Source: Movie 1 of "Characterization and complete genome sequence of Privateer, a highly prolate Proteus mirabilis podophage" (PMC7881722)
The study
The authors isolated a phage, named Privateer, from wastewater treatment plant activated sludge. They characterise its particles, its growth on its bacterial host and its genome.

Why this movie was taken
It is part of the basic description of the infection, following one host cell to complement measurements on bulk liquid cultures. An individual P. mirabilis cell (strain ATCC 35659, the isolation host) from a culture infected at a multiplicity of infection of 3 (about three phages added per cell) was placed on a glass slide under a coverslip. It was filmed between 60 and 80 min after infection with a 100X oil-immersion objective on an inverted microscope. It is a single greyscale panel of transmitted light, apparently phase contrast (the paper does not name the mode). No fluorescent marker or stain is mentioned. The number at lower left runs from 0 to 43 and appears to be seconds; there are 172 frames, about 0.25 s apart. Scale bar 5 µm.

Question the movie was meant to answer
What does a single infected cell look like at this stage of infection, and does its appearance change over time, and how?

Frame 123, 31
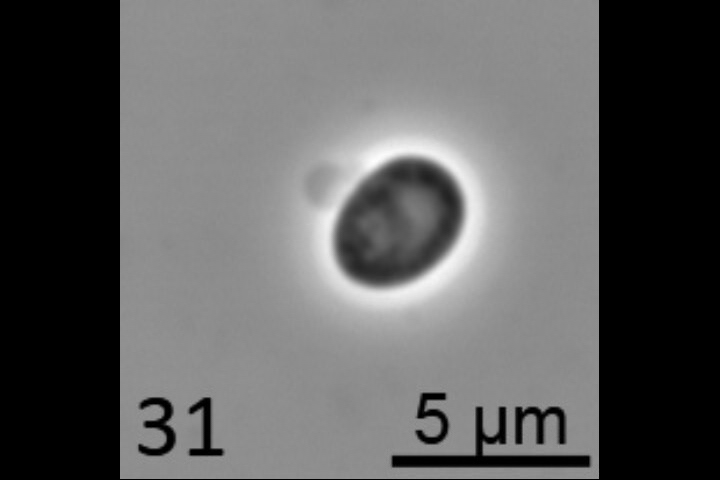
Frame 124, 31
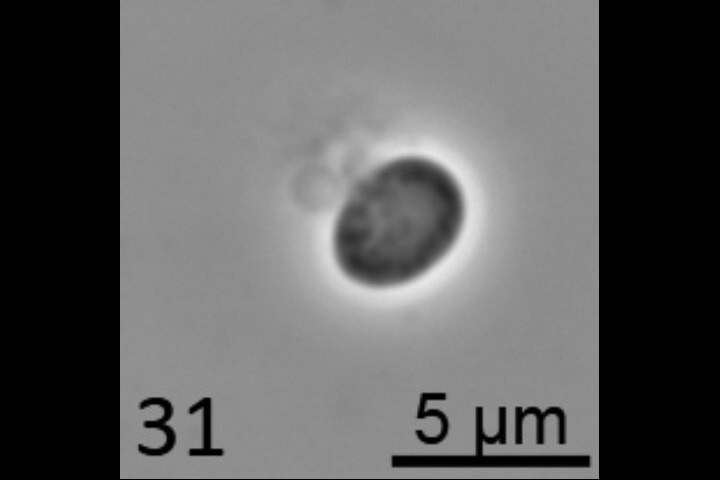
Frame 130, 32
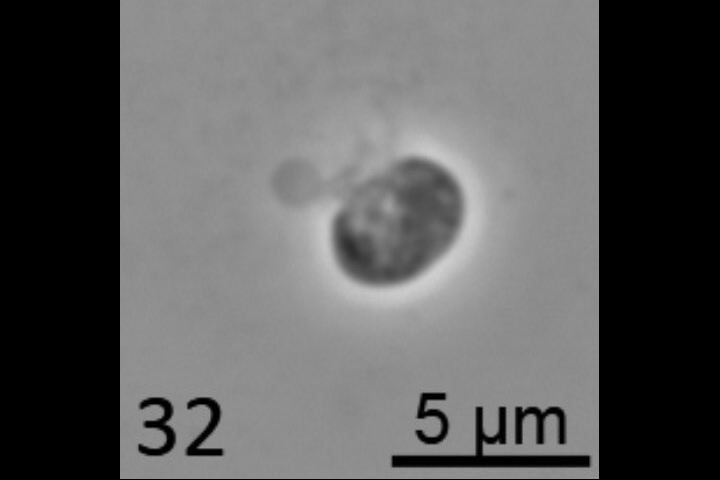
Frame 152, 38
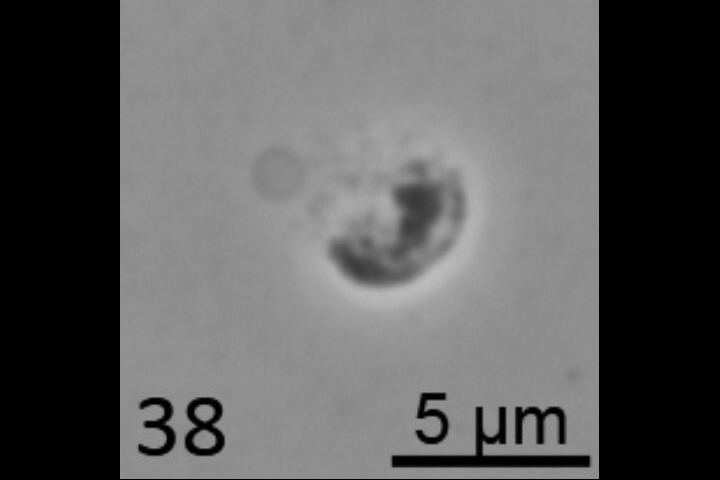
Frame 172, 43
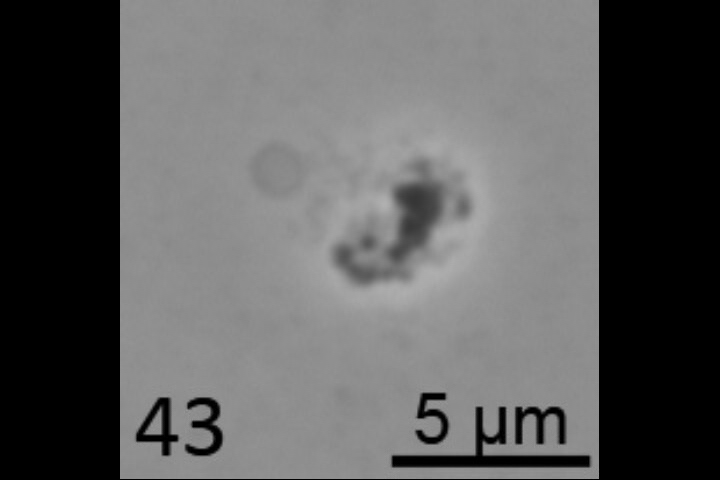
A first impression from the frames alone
The larger paler region reverses contrast and becomes a compact insoluble mass. Frames show the area of the larger paler region turning darker than its surroundings within about 1.5 s of the burst, then standing alone as a dense, irregular, almost immobile mass while the cytoplasm clears. Nucleoids are known to look pale in intact bacteria because they are less dense than the surrounding cytoplasm. Inference: a pre-existing insoluble body (host or phage DNA with protein, or a phage replication/assembly zone) stays behind and condenses once ribosomes and soluble proteins leave. If it contains virions, some progeny may stay trapped after lysis, so burst size measured in bulk could undercount or lag. Aggregated protein or collapsed membrane are alternatives.

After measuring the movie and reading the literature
One pale zone darkens and outlasts the burst
In one of three phage-infected Proteus cells, the larger pale zone inside the intact cell became a dark body that stayed in place for about 10 seconds after the burst; a smaller pale spot did the same in a second cell, and the third cell did not confirm it.

What cannot be tested comes first. No stain, labelled capsid or uninfected lysis control exists, so the nature of the body is open. And the test for a general rule came out against it: placed at random across the whole cell, the dark remnants of the two sister cells do not lie on unusually pale ground (p about 0.27 at best for s004's main bodies, 0.67-0.79 for s005's).

In the main cell the observation holds. A Proteus mirabilis cell infected with phage Privateer has two pale lobes. When its envelope ruptures, the larger one does not empty: it matches its surroundings after half a second, is clearly darker by two seconds, and remains while the cytoplasm clears (grey 106 to 67 there, 73 to 135 elsewhere). Random placements match as pale a site in only 0.1-1% of trials. Once resolved, from about 2.5 s, it hardly moves or changes area. Before that its outline matches poorly, so some incoming material is possible. The smaller lobe simply cleared.

In the second cell a round pale spot became a dark ball in place within a second and held its area for ten seconds, but the largest pale zone and another spot cleared and one pole body was dark throughout. In the third, a pale and a dark boot look alike by eye, yet overlap and tracking do not confirm it. So the larger pale zone persists in one of three cells, and a spot does in a second.

The reversal itself may be ordinary optics. In a simplified model, a body somewhat less refractive than cytoplasm looks pale while embedded and dark once exposed, without changing; denser bodies, or no body, do this rarely or never. The model underestimates the halo. 'Condenses' is not supported.

DNA-rich material would be pale, yet nucleoids freed by osmotic shock swell about a hundredfold, unlike this body. A C3 relative, SU10, stacks progeny heads in honeycomb packages, but a pure virion array should be dense, and a rough mass budget argues against it. Collapsed protein or membrane remains possible. Trapped progeny is untested.

The source paper says only that cells explode after little visible change; Figs 1 and 2 show no cells. The nearest opened paper, on T4/T7 explosive lysis, does not describe such a body in the passages read. The next test is DNA and capsid labels through lysis in many cells, with osmotically burst uninfected cells as control.

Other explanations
1) Ordinary DNA gel (host nucleoid or phage-DNA pool), about 0.4 as the content. For: pale, one or two lobes. Against: E. coli nucleoids enlarge about 100-fold in volume on osmotic shock (PMC10143432), while these bodies keep their area. Different medium and salt, so not decisive.
2) Phage replication/assembly zone or virion array, about 0.25. For: C3 relative SU10 packs heads in honeycomb packages (PMC4281155). Against: a tight virion array should be denser than cytoplasm, which rarely gives pale-then-dark; a rough dry mass of 40-180 fg exceeds the roughly 14 fg of DNA (27 fg if protein equals DNA) in 140 virions (model-dependent inference).
3) Material that collapsed or moved onto the spot in the first 2.5 s (membrane, protein, cytoplasmic remnant), about 0.2. For: poor early outline match in the main movie; several remnants that were dark throughout, and no whole-cell association in s004 and s005. Against: in-place change at the s004 spot within 0.75 s.
4) Densest part imaged past the phase-contrast turning point, about 0.1. Disfavoured by the model (best rms 0.143 against 0.016), not closed.
5) Coincidence of remnants with pale zones, as a rival to generality: unlikely in the main cell (0.1-1%), not excluded in s004 (p about 0.27) or s005.
6) Drift, splice or display artefact, <0.03: background constant; clearing and darkening zones share frames.

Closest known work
Nearest opened: PMC8289217 (passages), T4/T7 explosive lysis of E. coli in phase contrast with 'grey, ghosted shapes'. Same: lysis type, imaging mode. Left as new: a pale zone followed in register into a dark retained body, in one cell and at one spot of another.
PMC11205073 (passages): nucleoid pale and of lower refractive index. Same optics before lysis; not about phage lysis.
PMC10143432 (passages): osmotic-shock nucleoids swell about 100-fold; opposite behaviour.
PMC4281155 (passages): C3 phage SU10, honeycomb packages of heads in fixed E. coli; no lysis or phase contrast.
PMC4834629 (passages): explosive lysis of P. aeruginosa releases stained DNA into the environment; no compact body in passages read.
PMC6102473 (passages): Atu_ph07 lysis by DIC; no such body in passages read.
PMC9067925 and PMC7589130 (search openings only): jumbo-phage compartments; different phages.

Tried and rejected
My earlier claim that both other movies repeat the effect is withdrawn: unbiased segmentation and whole-cell placement do not support it, and the s004 right-half correlation (-0.50) used a half chosen after looking; whole-interior r there is -0.13 and in s005 +0.17. Optical-flow tracking in s005 ended on cleared ground. Denser-body contrast reversal, my first idea, was disfavoured by the model. Condensation: no shrinkage. A pure virion array: disfavoured by polarity and mass budget. In s004 an apparent area jump at frame 45 (1.69 um2) is a threshold merge.

